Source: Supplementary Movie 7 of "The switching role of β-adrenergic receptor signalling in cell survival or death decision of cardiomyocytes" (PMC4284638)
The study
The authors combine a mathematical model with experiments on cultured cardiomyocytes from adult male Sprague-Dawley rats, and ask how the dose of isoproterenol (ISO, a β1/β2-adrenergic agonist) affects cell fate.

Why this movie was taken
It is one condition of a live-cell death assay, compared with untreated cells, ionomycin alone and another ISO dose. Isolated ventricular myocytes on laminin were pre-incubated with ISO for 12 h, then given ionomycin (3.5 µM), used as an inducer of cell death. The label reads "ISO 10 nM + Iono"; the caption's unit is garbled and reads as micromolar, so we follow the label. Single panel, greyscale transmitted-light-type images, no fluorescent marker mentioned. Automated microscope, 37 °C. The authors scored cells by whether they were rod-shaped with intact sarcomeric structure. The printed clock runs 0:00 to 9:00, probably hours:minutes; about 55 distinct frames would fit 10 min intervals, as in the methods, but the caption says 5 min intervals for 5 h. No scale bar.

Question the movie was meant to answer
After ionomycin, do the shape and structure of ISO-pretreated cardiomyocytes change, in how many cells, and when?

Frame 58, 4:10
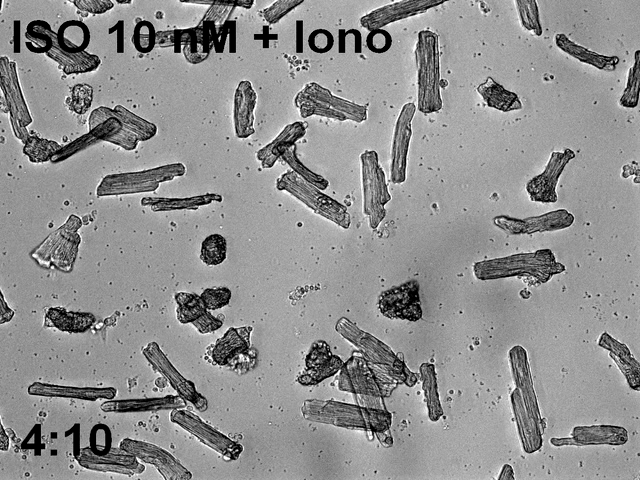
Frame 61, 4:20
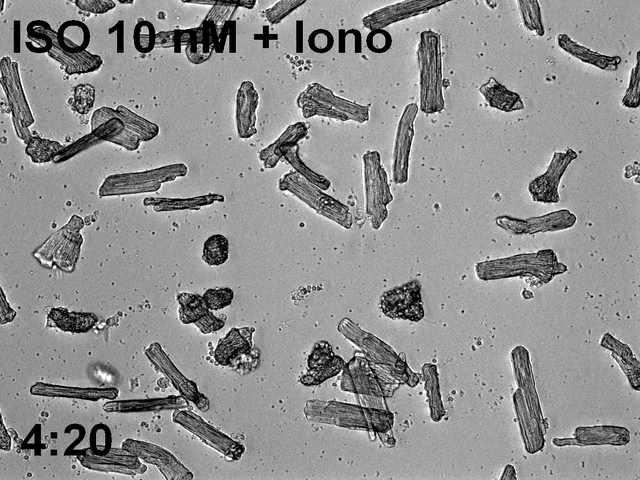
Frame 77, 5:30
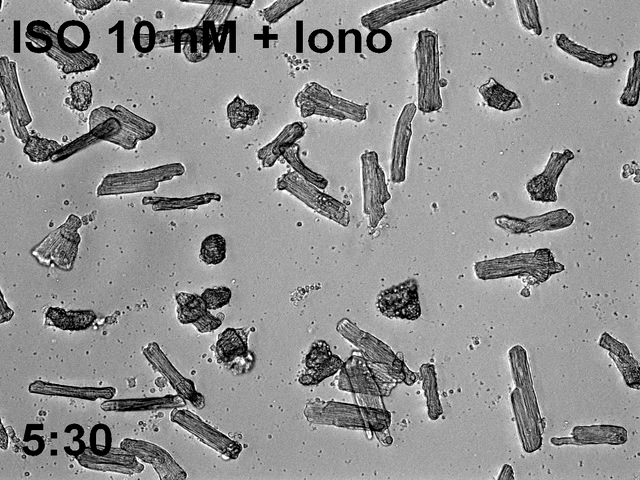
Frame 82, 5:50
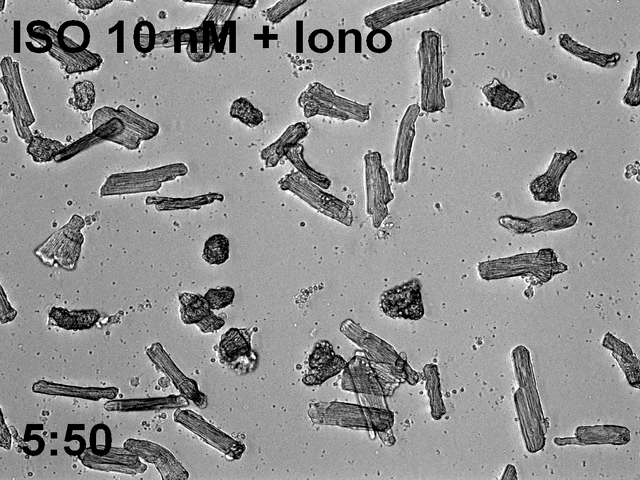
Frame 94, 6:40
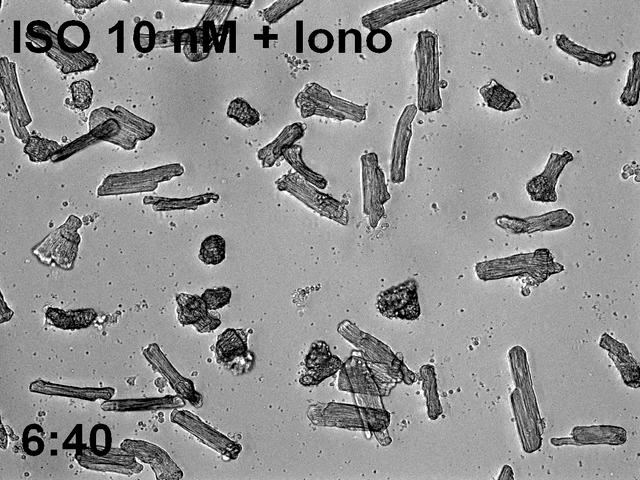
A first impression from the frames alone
After one end of a rod breaks down, the apparently intact end does most of the moving, and the damage stays confined for five hours. Seen: between 3:50 and 4:10 one end folds into a lobe with oblique, fanned myofibrils. The lobe then rounds slowly into a disc-like body lying over the cell, clear by about 7:20-8:20, while the rest keeps parallel striations. By eye in the close-ups, the pointed tip at the damaged end stays nearly in place after 4:10. The opposite blunt end slides inward by very roughly a tenth of cell length, a little at a time. The notes treat the damage as local and not dragging on the remainder; this movement partly challenges that. Known: hypercontracture in a Ca2+-overloaded myocyte usually engulfs the whole cell. Inference: the lobe may act as a slow winch or be firmly anchored while the rest creeps, and a boundary (local mitochondrial clearance, an internal barrier or a resealed membrane) may stop contracture from propagating. Body contracture with weak laminin grip at the far end would look similar.

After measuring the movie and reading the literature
Striated body beside a crumpled end also shortens
In one calcium-overloaded heart cell, the far, normal-looking end crept inward for five hours after the other end crumpled, because the normal-looking body next to the crumpled end was itself shortening; a neighbouring cell showed similar one-sided creep without any crumpling event.

What could not be tested comes first. The strain profile was measured in one cell only. Sarcomere length is near the sampling limit, and nothing reports Ca2+, membrane or mitochondria. Cause and mechanism are therefore inference.

The first reader was right that the normal-looking end moves. After the fold at about 3:50-4:00, the blunt end advances 7.1-7.7 px in five hours and the tip 2.6-2.9 px, while two nearby particles stay within 0.3 px. Drift cannot explain ends moving in opposite directions. But the asymmetry depends on when counting starts: over the whole movie the blunt end moves 9.6 px, the tip 6.6 and the damaged face 8.5.

Landmarks converge on a point about 60% along the cell. Over the five hours the far quarter shortens about 5% and the striated body beside the lobe about 19%. Imposed deformations show that the tracker distinguishes uniform contraction and a rigid body reeled into the lobe from a shortening zone, and the cell resembles the zone most. The zone warp was drawn after seeing the data.

Evidence against a sharp band must be set beside this. One tracker setting gives nearly even strain (6.5% near, 3.7% far) for the first four hours after the fold; another gives 17% and 1.4%. The tip also moves less than the shoulder, so that side is not rigid. I therefore keep 'graded, strongest near the lobe' and drop a bounded band.

Evidence against a special role for the fold: the adjacent rod's left end crept 3.7 px before and 4.0 px after it with its right end still, and one further rod did likewise. That is 2 of 5 other rods measured. In our cell the blunt end began moving before the fold and sped up after it, and again after 7:40; this is timing only.

End-first breakdown was seen by eye in 3 of 3 other movies, untreated control included. The clearest match, in ISO 10 uM + ionomycin, collapsed entirely within about two hours, so confinement is not a rule. Of 12 rods tracked to the end in treated movies, 10 shortened by over 10%; control rods could not be segmented.

The source paper counts intact rods and its Fig. 4h shows another cell. Within-cell contraction bands under Ca2+ overload are known. What remains new is one cell's hours-long displacement profile: visible integrity does not mean mechanical integrity. Profiling many end-collapsed cells, with sarcomere and Ca2+ imaging, would decide it.

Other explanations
1. Uniform body contracture with an off-centre fixed point (about 20%). For: end motion roughly scales with distance from x~533; 24-47 is almost even at one setting; most other treated rods shorten. Against: over the full period the far quarter shortens 5%, where uniform contraction reads 14%.

2. Lobe winches in a rigid body (about 8%). For: the far quarter is nearly rigid. Against: shortening begins near x=501, well before the lobe; the winch warp is flat to about x=519.

3. Creep unrelated to the fold, from weak grip at one end plus general slow shortening. Overlaps the main explanation and is not excluded: 2 of 5 other rods creep on one side. For a link in this cell: the blunt end is near still for two hours, then moves from about 2-3 h, before the fold, and faster after it, timing only.

4. Second cell or flap lying on the rod (about 3%): shoulder and striations are continuous from frame 1; no membrane label.

5. Drift (<2%): local particles still, ends move in opposite directions.

6. Barrier or resealed membrane confining damage: untestable here, and shortening crosses the visible border.

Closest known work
Nearest opened: PMC9842683 (passages): Ca2+ overload in saponin-permeabilised perfused rat heart forms contraction bands within cells, needing cross-bridges and ATP, partly calpain. Same: non-uniform over-contraction inside a myocyte. Differs: tissue and saponin, over minutes. What is left as new: only an hours-long displacement profile in one free rod whose one end has crumpled.
PMC12325465 (passages): hypercontracture review; spread between cells by gap junctions; within-cell slow spread not found in passages read.
PMC13705572 (passages): isolated rat myocytes, Ca2+ rise then sharp 2-3 fold whole-cell shortening; fast and whole-cell.
PMC5487341 (passages): ionophores on adult myocytes; ionomycin raises mitochondrial Ca2+ without altering TMRM; no partial collapse in passages read.
PMC10253216 (opened, no keyword match).
PMC4284638: source, see above.
Not opened, listings only: PMC9431694 (repair caps), PMC8177425 (local laser sarcomere damage).

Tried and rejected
Threshold edge tracker failed on debris and halo; replaced by patch tracking and kymographs. First segmentation found no rods; the second found 15, none in the control. Rejected: drift; 'both ends move equally' after the fold (nearly true over the whole movie); 'stably confined' (shortening crosses the border and speeds up late). Disfavoured by synthetic warps but not excluded: winch, uniform contraction. Weakened on re-check: a sharply bounded band, because one tracker setting gives almost even strain over 24-47; and a causal link to the fold, because the neighbour and one more rod creep on one side too. Other cells by eye: ISO 10 uM cell with an end lobe that collapsed fully; control rod with bulbs at both ends and a shrinking striated middle; ionomycin-only rods.

